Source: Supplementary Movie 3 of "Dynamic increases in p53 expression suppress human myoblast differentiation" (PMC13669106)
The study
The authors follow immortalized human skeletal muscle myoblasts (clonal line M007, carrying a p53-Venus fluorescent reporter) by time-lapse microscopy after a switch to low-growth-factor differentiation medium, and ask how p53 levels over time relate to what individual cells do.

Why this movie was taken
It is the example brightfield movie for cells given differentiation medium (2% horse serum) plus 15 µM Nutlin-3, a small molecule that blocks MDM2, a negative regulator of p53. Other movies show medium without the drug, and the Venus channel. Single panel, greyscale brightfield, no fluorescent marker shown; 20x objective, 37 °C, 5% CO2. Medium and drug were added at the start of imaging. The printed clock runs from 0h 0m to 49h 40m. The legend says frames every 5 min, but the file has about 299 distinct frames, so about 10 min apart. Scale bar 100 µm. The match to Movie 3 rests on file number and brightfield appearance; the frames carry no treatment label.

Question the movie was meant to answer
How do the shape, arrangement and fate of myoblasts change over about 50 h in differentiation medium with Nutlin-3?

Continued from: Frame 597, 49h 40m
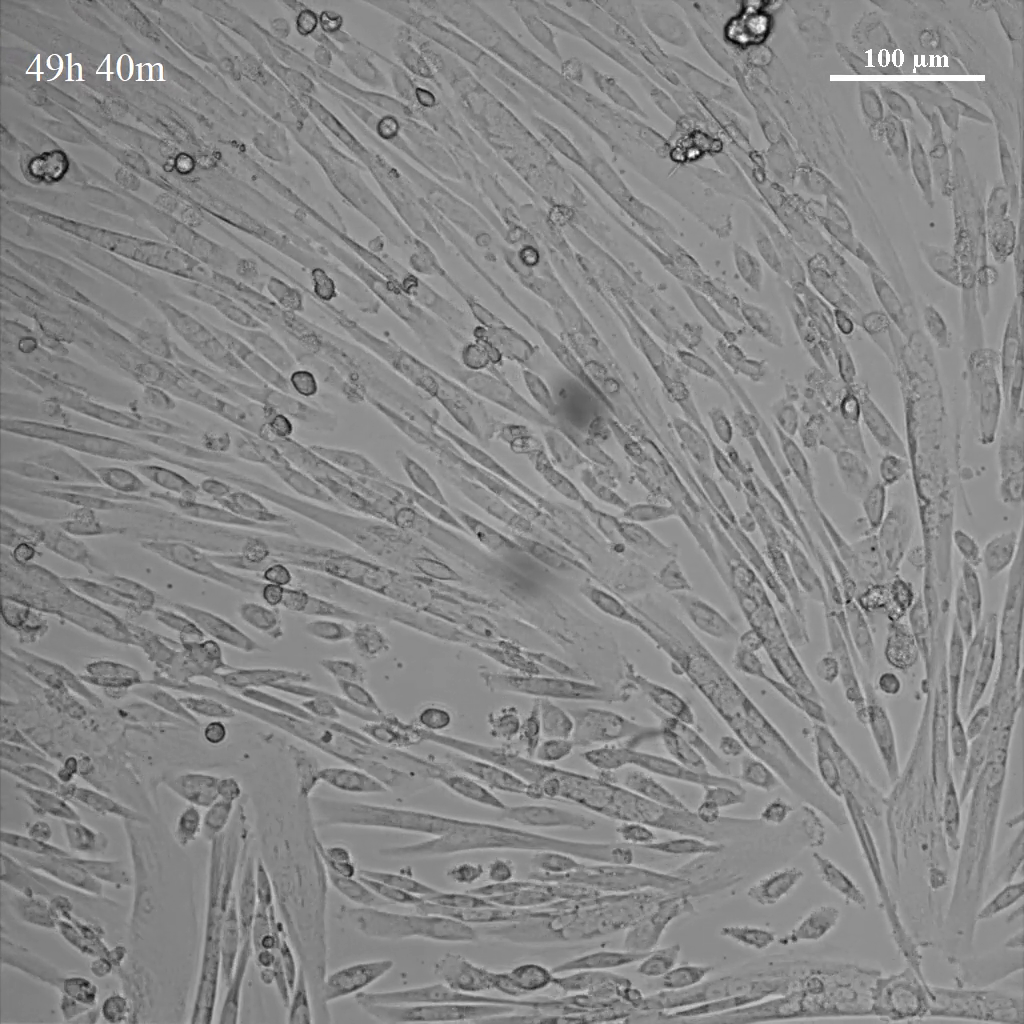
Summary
Human myoblasts leave proliferation, align, and then either fuse into multinucleated myotubes, stay single or die. Growth-factor withdrawal favours cell-cycle exit and differentiation. Nutlin-3 should raise p53, which can enforce arrest or trigger apoptosis, but brightfield shows neither p53 nor its targets.

Near-confluent single cells were still dividing at 0h. Divisions continued to about 14h, and the last clear one came at 16h 30m. By 9h 30m most bare gaps had closed. By 20h slender cells converged on a hub in the lower right. Compact rounded bodies, counted automatically, rose from about 5 per field in the first 13h to about 20 at 24h and about 40 from 29h, then levelled off; some attached cells blebbed and rounded nearby. Plausible young myotubes appeared between 27h 40m and 29h 40m. Nuclei then moved down a smooth band into the hub, where about a dozen were packed by 34h 55m and twenty or more by 46h 10m. The hub collapsed within about 15 minutes, probably because adhesion failed under contraction. By 49h 40m, nucleus-filled tubes lay among bare gaps, single spindle cells and dead remnants.

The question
The movie answers this partly. Myoblasts changed from a crowded sheet (0h) to slender, converging streams (20h), then to a mixture of myotubes, unfused spindle cells and rounded bodies (33h 30m, 49h 40m). Fusion is well supported by nuclei travelling inside a band (31h 10m to 33h 15m) and packed without visible borders (46h 10m), although no membrane merger was resolved. Death is supported by attached cells that blebbed and rounded at 28h 40m to 29h 40m; drifting bodies make its rate uncertain. Loss of division fits arrest but does not prove it.

The study's companion movies add a limited comparison. In the drug-free example, broad, smooth myotube-like cytoplasm covers most of the field by 40h to 50h, and the same count finds about 15 rounded bodies rather than about 40. In the Nutlin-3 Venus example, bright p53-Venus spots rise from none at 1h to about 5 at 11h and about 22 from 41h, against 3 or fewer without drug. This suggests that Nutlin-3 raised p53, added to cell loss and limited fusion without abolishing it. With one field per condition, differing at the start, it is not proof. In mouse primary myoblasts, Nutlin-3 blocked proliferation and differentiation without raising apoptosis (PMC5918193), so the deaths here cannot be assigned to p53 from this movie.

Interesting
1. The stream-convergence site at 20h later became the largest apparent syncytium. Tension or prolonged end-to-end contact may favour fusion there, crowding may bring in more cells, or the hub may simply be where nuclei from a myotube above were delivered. I am moderately sure of the association, not of the cause. Micropatterns that impose convergence, with membrane and nuclear labels and mild myosin inhibition, could test it.

2. The hub collapsed between 46h 10m and 46h 25m, after its cord had vanished within five minutes at about 41h 20m. Maturing myotubes may generate more force than their adhesions can bear. I am confident of the collapse, less so of the mechanism. Traction force microscopy, stronger matrix coating and blebbistatin could test it.

3. Cells died beside the early myotube at about 29h. In mouse C2C12 myoblasts, added apoptotic cells raise the fusion index through exposed phosphatidylserine (PMC12897927); here the proximity may be chance, and the drug-free field fused more extensively with fewer rounded bodies. My confidence is low. Annexin V imaging, spatial statistics and caspase inhibition, with and without Nutlin-3, could separate these.

